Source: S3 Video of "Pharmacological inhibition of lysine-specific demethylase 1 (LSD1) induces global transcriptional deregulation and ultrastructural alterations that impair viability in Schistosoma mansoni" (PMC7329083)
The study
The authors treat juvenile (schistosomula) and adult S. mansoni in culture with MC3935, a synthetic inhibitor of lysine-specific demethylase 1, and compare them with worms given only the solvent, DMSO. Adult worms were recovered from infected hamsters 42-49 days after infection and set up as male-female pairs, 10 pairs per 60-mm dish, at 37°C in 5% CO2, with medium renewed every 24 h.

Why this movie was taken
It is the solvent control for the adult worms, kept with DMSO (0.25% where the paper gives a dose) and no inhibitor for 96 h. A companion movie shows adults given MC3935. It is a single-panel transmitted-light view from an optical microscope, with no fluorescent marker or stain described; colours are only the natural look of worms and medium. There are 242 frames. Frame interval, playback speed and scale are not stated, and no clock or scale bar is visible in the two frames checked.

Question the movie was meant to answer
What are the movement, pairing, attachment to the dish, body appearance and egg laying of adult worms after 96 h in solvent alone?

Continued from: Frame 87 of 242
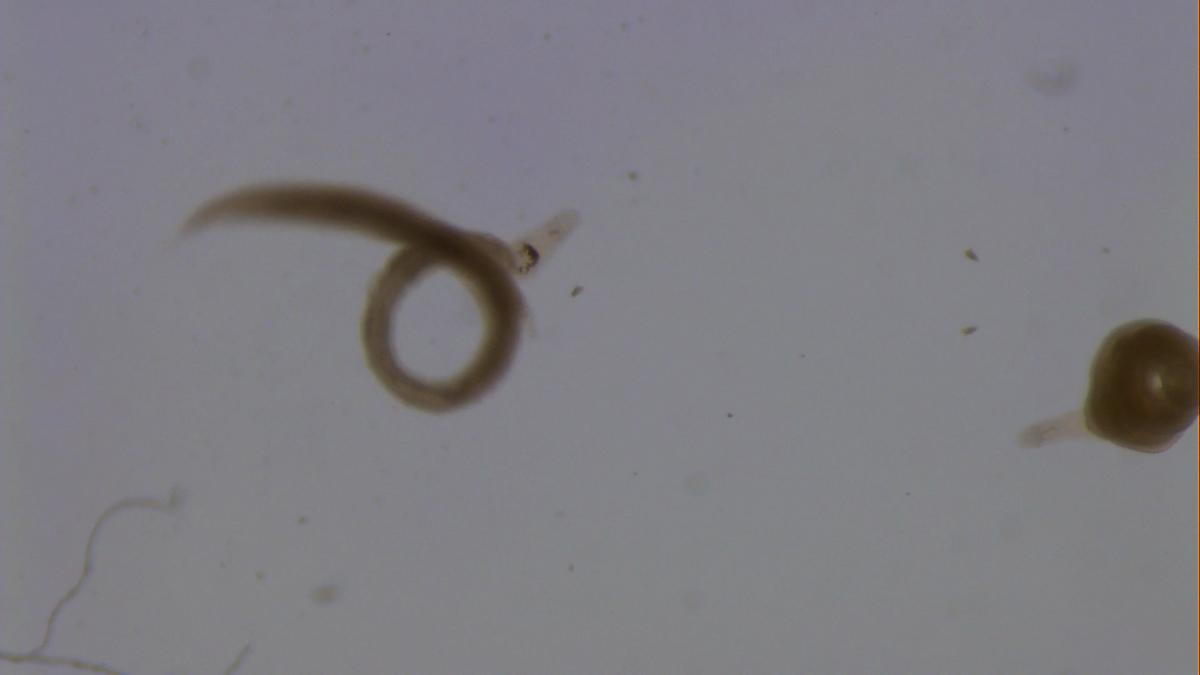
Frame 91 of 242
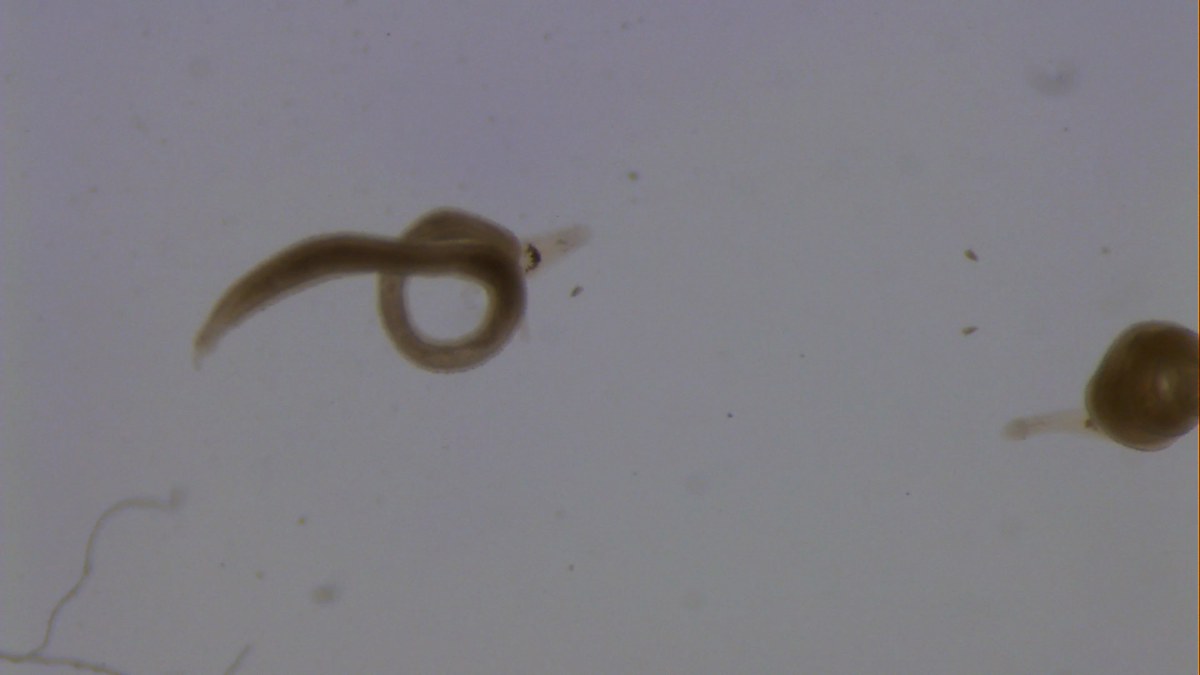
The male follows the jerk with a slowing curl. His loop keeps tightening and the tail bends toward the loop's side, mostly in the first half of the interval, after which the tip is drawn slowly inward. Longitudinal muscle probably stays shortened along the inside of the curve, so the jerk starts a sustained bend rather than an isolated twitch. His hindbody sharpens as it slows, consistent with less motion or a return to the focal plane.

The front body arches outward as the hindbody sweeps off it, so that hump is both exposed and actively bent. The gut granules shift only slightly and the forebody tilts, again fitting an anchor at its base. The slender tip remains faintly visible beside the loop, so the likely female's front end is covered rather than withdrawn.

The second worm's forebody grows longer and thinner, probably by circular-muscle squeezing, and the dark granules at its base, visible earlier, re-emerge from under the coil. Their matching position supports gut pigment in both worms. No new egg-like ovals appear.

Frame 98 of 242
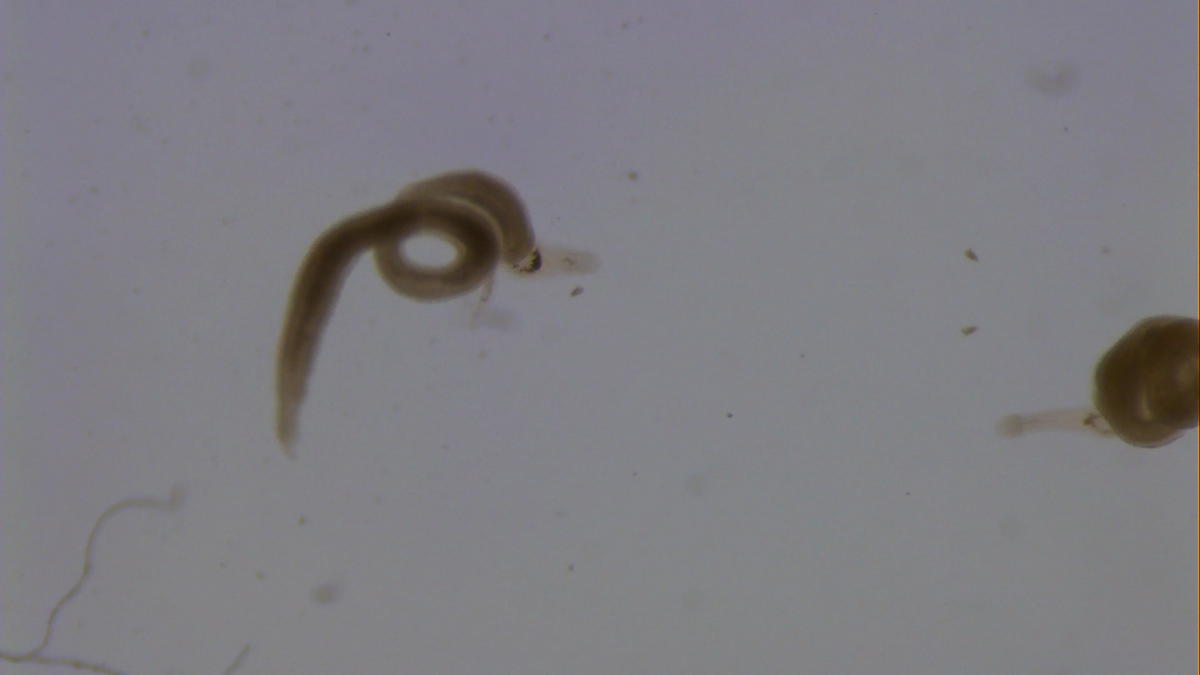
The male deepens his curl in a smooth, sustained contraction. His loop shrinks to a tight ring while the hindbody swings well around toward the loop's side, with most of the bend near where it leaves the loop and the rear staying fairly straight. Longitudinal muscle there is probably still shortening on the inside, so the slowing noted earlier was not the end of the bend. The front body arches further out as the forebody swings down, yet the gut granules barely shift, again fitting an anchor near the ventral sucker.

The shrinking loop uncovers the slender process with its cross-mark and pale tip. It now points back toward the coil, but its line still leads to the gap between loop and forebody base where it arose before. It and the male's forebody have turned the same way by similar amounts, so the front of the likely pair again pivots together about the anchor.

A stationary haze near its tip was there before the loop covered it, so it is out-of-focus debris rather than freshly regurgitated gut content. The second worm's exposed front lengthens slightly as its coil shifts. No new egg-like ovals appear.

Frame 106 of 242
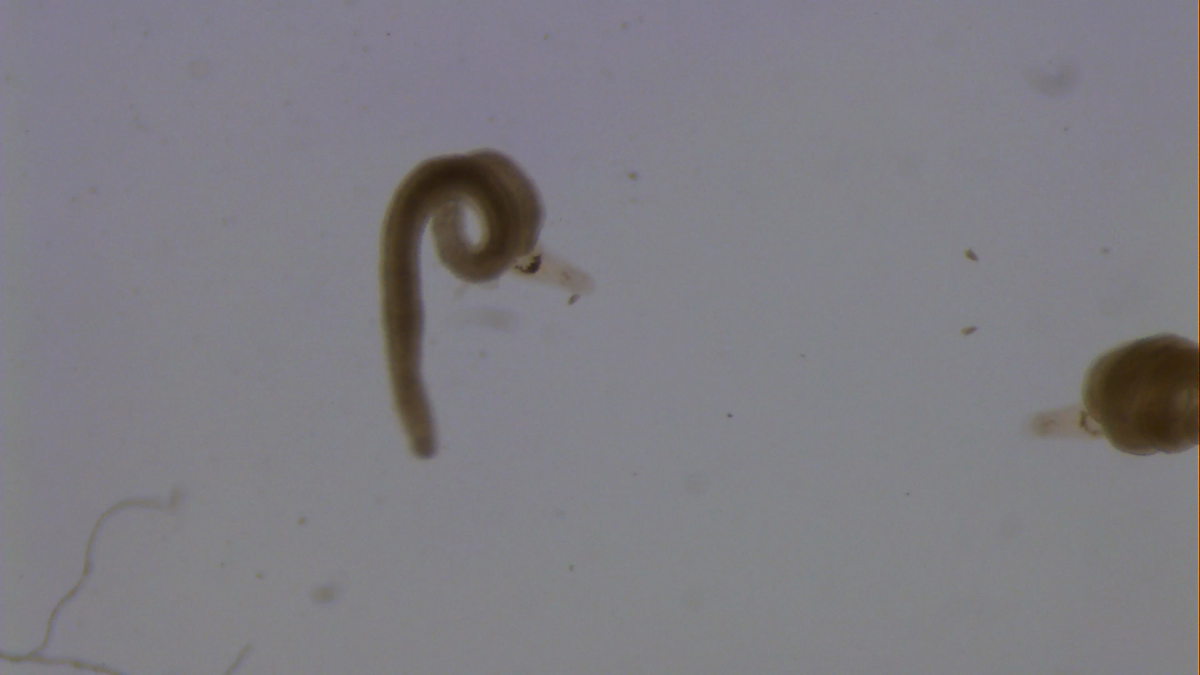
The male keeps winding up his curl, now in two pulses: his hindbody swings toward the forebody side, nearly pauses, then speeds up again. Renewed shortening of inner longitudinal muscle probably drives this, as the loop closes to a narrow slit and the hindbody presses over the arched front body. His tail also changes from tapered and pale to blunt and darker-tipped, with slightly wavy margins, which fits longitudinal contraction there and reverses the earlier elongation.

The gut granules barely move while the forebody pivots about them until its tip reaches the nearby egg-like oval. That oval, still until then, shifts about half its length while the others stay put, so he nudges it; it lies loose and is not newly laid.

The slender process keeps turning backward with the pivoting front, and by the end only its pale tip shows beyond the loop's lower edge, so it is covered rather than withdrawn. A separate pale fleck appears beside it as the loop lifts away. The haze stays unchanged.

The second worm gradually shortens its forebody as its coil's gap closes.

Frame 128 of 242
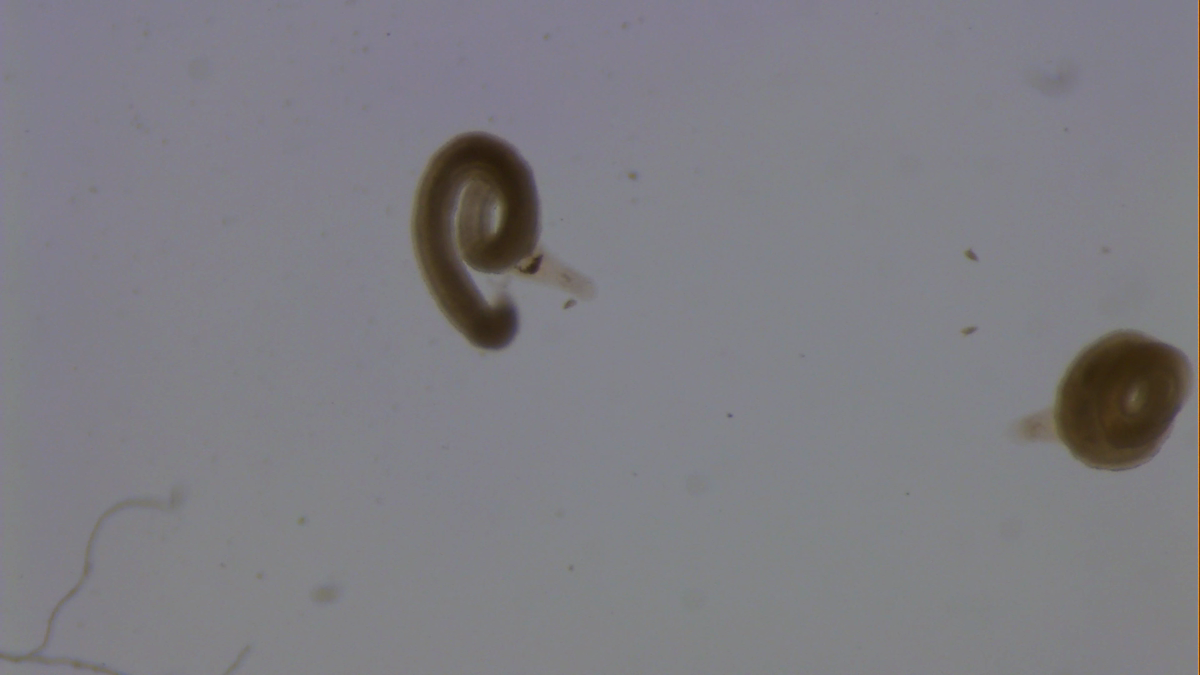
The male winds his curl tighter: his hindbody swings toward the forebody, then visibly shortens and thickens as the tail tip hooks inward. After this fast phase he mostly holds the hook, with a small sway out and back, so inner longitudinal muscle is probably staying contracted. The tip's blur could mean it has lifted off the focal plane. His outer turn also slides over the pale front hump, hiding it, while the gut granules and forebody stay nearly fixed, still fitting a sucker anchor. The egg-like oval by his forebody tip is pushed on early, ending about one egg length from its first place, then lies still.

Early in the interval the slender process projects backward from under the loop, its line still leading toward the forebody base, before the hindbody covers it. The pale mark that stays at the loop's edge afterwards is the separate fleck, so it says nothing about the likely female. Fine lines along the inner turn could be canal margins or an enclosed female; I cannot tell which.

The second worm extends a thin forebody, then shortens it as its coil advances into view. This resembles extend-and-pull creeping, but the tip also recoils, so any oral-sucker grip is incomplete or absent. Its full coil is tight, without obvious surface damage. No new egg-like ovals appear.

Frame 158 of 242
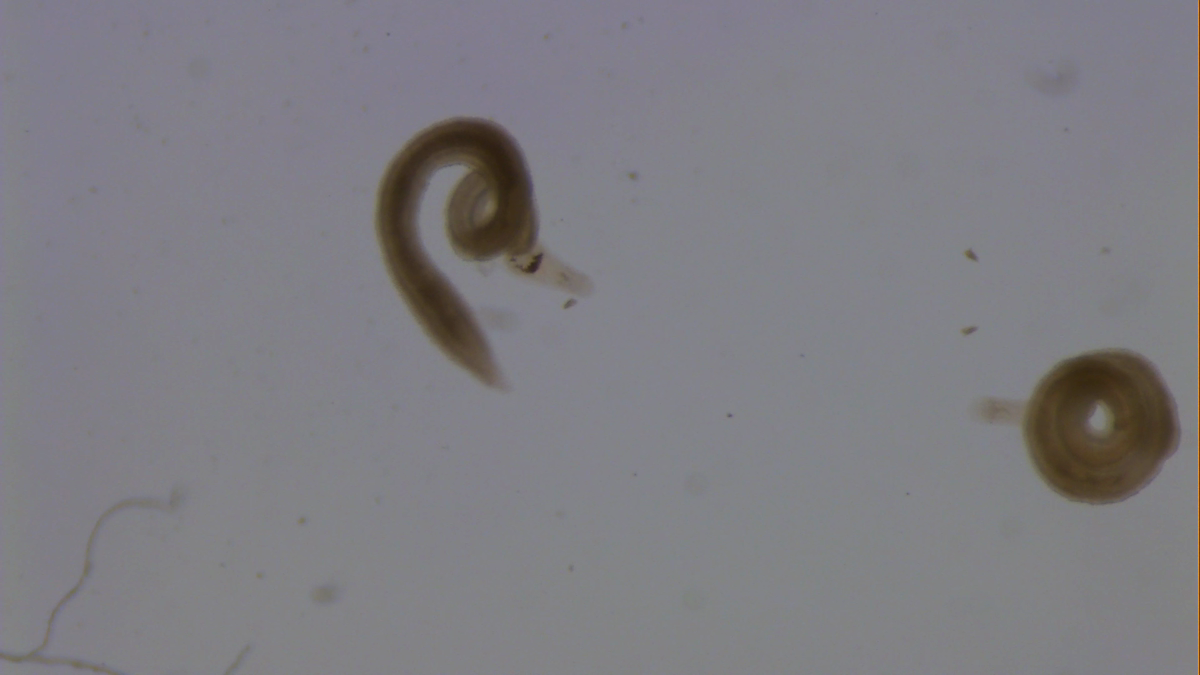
The male first winds up further, then reverses into active uncurling. His hooked hindbody sweeps across his forebody, and the blunt tail lengthens into a taper that projects past it. It then swings back and the outer turn opens, ending as a long, nearly straight hindbody. Circular muscle squeezing and relaxing inner longitudinal muscle probably drive this. His innermost turn closes into a small ring late on, so front and rear still act separately.

The gut granules and forebody reappear almost where they were covered, again fitting a sucker anchor. The tail passes the nearby egg-like oval without moving it, perhaps lifted off the dish. The slender process is not visible; only the pale fleck shows under the loop, so pairing is neither supported nor weakened here.

The second worm shortens, then extends a thin forebody, and its coil becomes rounder and shifts the same way. The net advance strengthens extend-and-pull creeping, although the tip recoils slightly at the end. No new egg-like ovals appear.

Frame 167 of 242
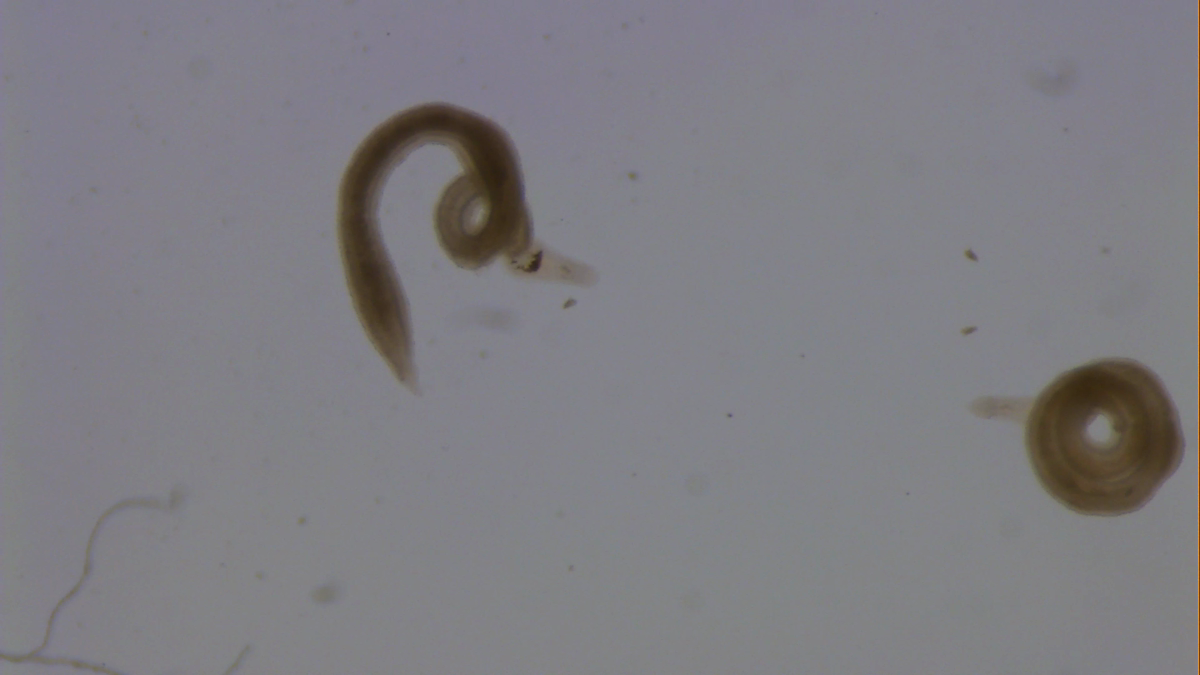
The male continues uncurling behind a front ring that stays closed. His hindbody swings away from the forebody, fast at first and then slowing to a drift, while the turn between ring and hindbody bows outward. Longitudinal muscle on the inside of that turn is probably relaxing while the ring's inner muscle stays shortened, again showing separate control along the body. The tail keeps its taper, so this phase is mostly bending rather than further lengthening.

The ring is drawn slightly outward too, yet the gut granules hardly move and the forebody only tilts, consistent with a sucker anchor. Fine lines still follow the ring's curve, compatible with canal margins or an enclosed female. The pale fleck is covered as the ring shifts, and the slender process remains out of sight, so this stretch adds nothing on pairing.

The second worm shortens its forebody, then re-extends it thinner, but its coil slides mainly sideways without advancing. That weakens my creeping interpretation in favour of probing. No new egg-like ovals appear.

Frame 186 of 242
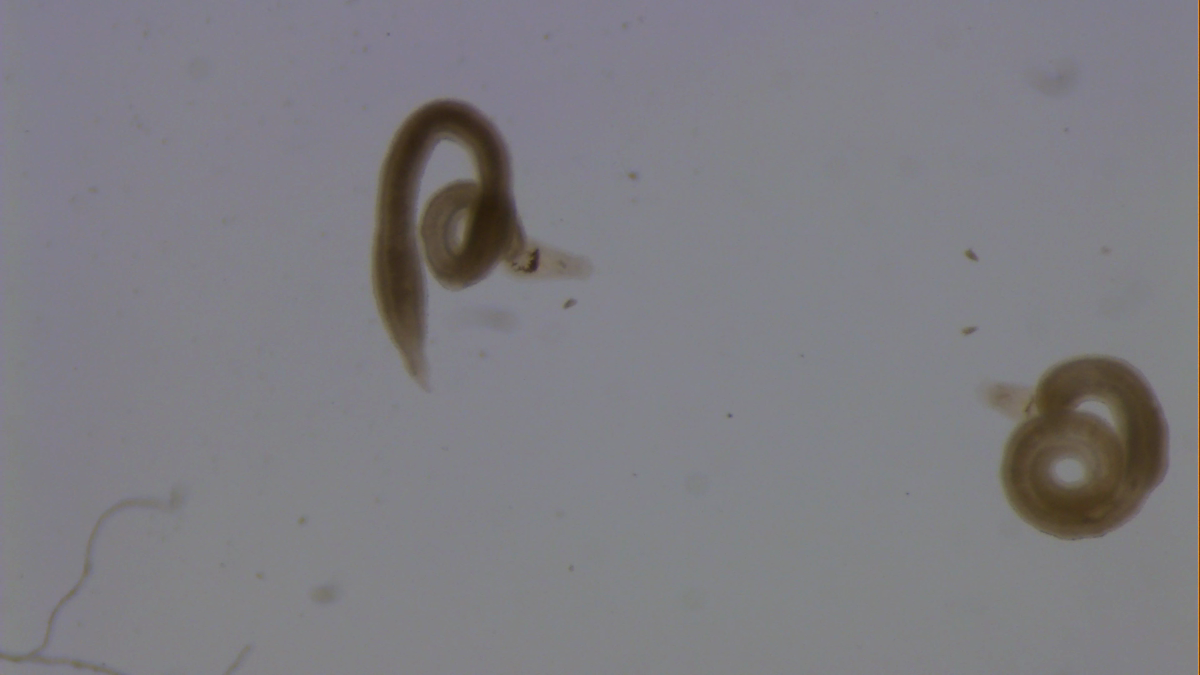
The male stops uncurling and starts to fold his hindbody back beside the front ring. The broad outer turn steadily tightens into a hairpin, while the tail swings toward the forebody and then reverses, leaving the hindbody nearly straight. Longitudinal muscle is probably shortening on the inside of the hairpin as the tail's bend relaxes. The front ring meanwhile loosens and its gap lengthens, so its closure was temporary and separate from the bending behind it. The gut granules and forebody barely shift, again consistent with a sucker anchor. The slender process is not visible, so pairing remains unresolved.

The second worm extends a thin forebody with a knob-like tip, probably the oral sucker, then shortens it into a broader stub. As its coil unwinds into two loops, the body advances while the tip recoils by a similar amount. This partly revives extend-and-pull creeping, but with slipping or no firm oral grip. No new egg-like ovals appear.

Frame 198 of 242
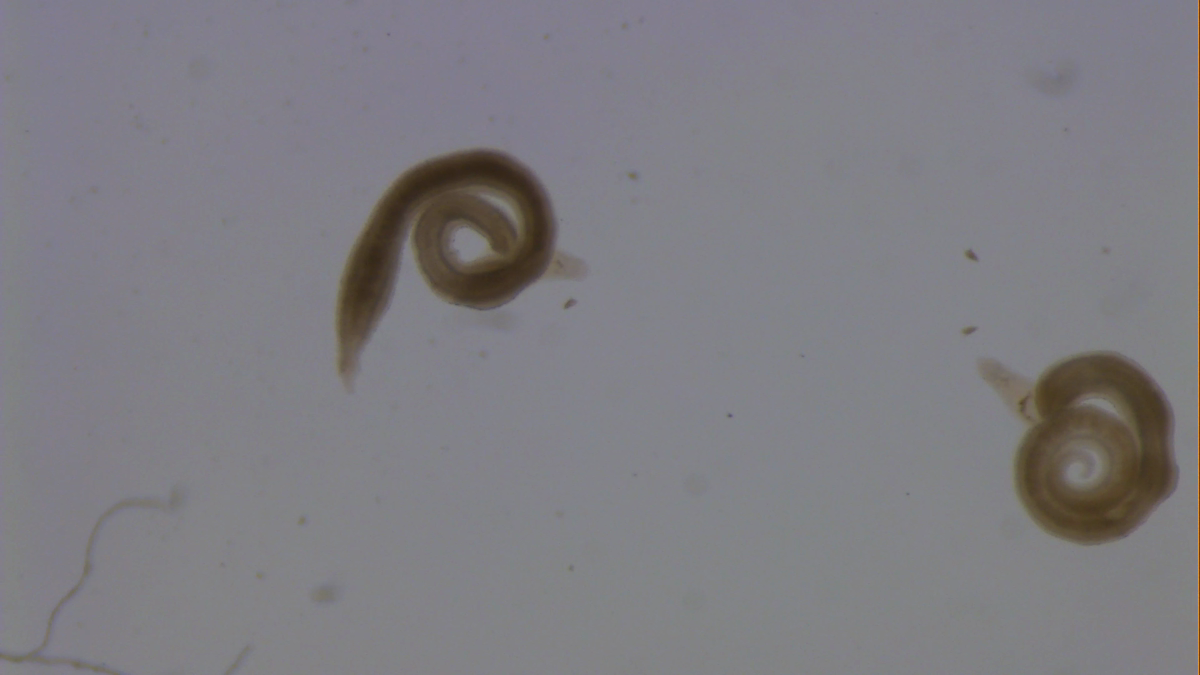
The male is shifting his main bend forward rather than tightening the hairpin further. He nearly pauses, then swings his hindbody steadily outward as the rear limb of the hairpin straightens. The curve nearer the front wraps closely around the ring, probably because inner longitudinal muscle relaxes behind while staying shortened ahead. The ring itself keeps loosening: its gap widens and rounds, and its inner edge becomes slightly uneven, perhaps small tegument folds or a canal margin.

The outer turn slides over the forebody base and hides the gut granules, but the exposed forebody tip hardly moves, so coverage explains their loss and a sucker anchor remains plausible. The slender process is still not visible.

The second worm lengthens and tilts its forebody, uncovering dark granules at its base, while its coil's gap fills with a pale inner spiral. This is probably its own tail winding inward, though an enclosed female is possible. The coil backs away late as the forebody extends, again favouring probing over creeping. No new egg-like ovals appear.

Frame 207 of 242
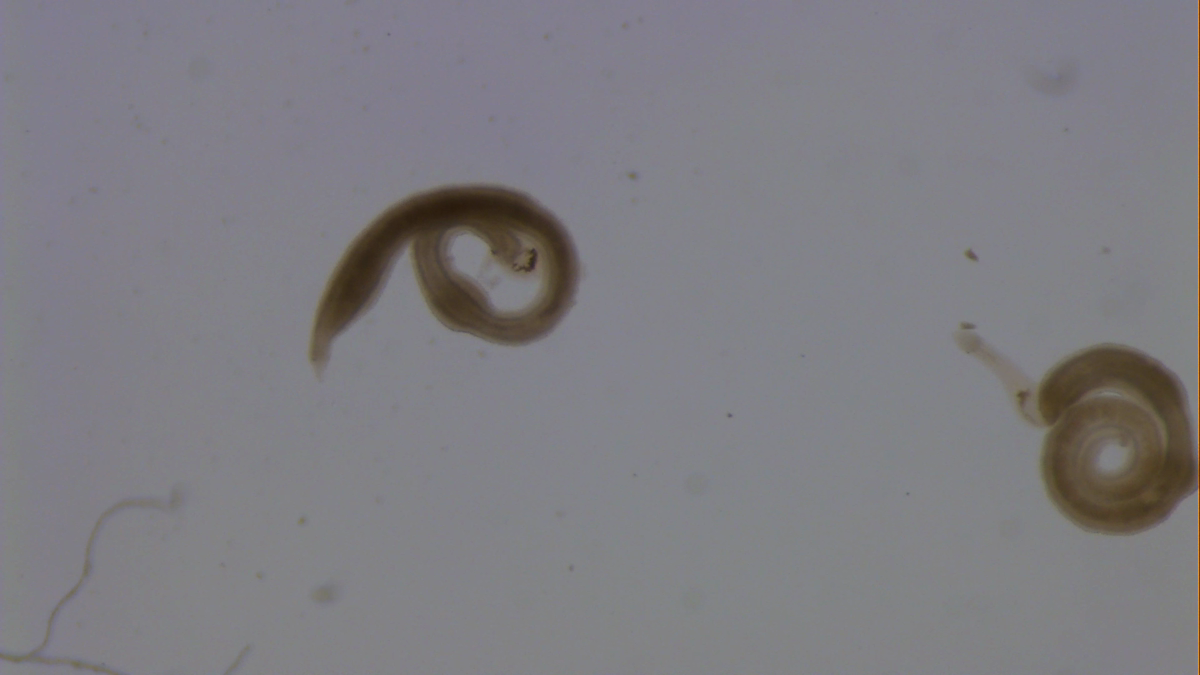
The male relaxes his front coil further: the ring and the outer turn behind it merge into one broad loop as the body bows steadily outward, while the hindbody tilts and the tail shifts only modestly. Inner longitudinal muscle is probably lengthening there. The near limb stays thick, with a local bulge, beside a thinner, paler stretch, so contraction is still uneven along him, though a twist or canal fold could look similar.

The gut granules re-emerge inside the loop near where they were covered, supporting coverage and an anchored forebody base. The forebody tip and nearby egg-like oval are covered in turn. Two pale things show beside the granules: a short stalk rooted at the front body's edge, which could be the tip of the likely female's front end, and the separate fleck seen earlier. Neither shows a dark inner line, so pairing is not settled by them.

The second worm stretches a thin forebody until its knob-like tip, probably the oral sucker, meets an existing egg-like oval, which shifts and turns slightly. Its coil backs away and opens centrally while its granules barely move, so it too may be held near the forebody base. No new egg-like ovals appear.

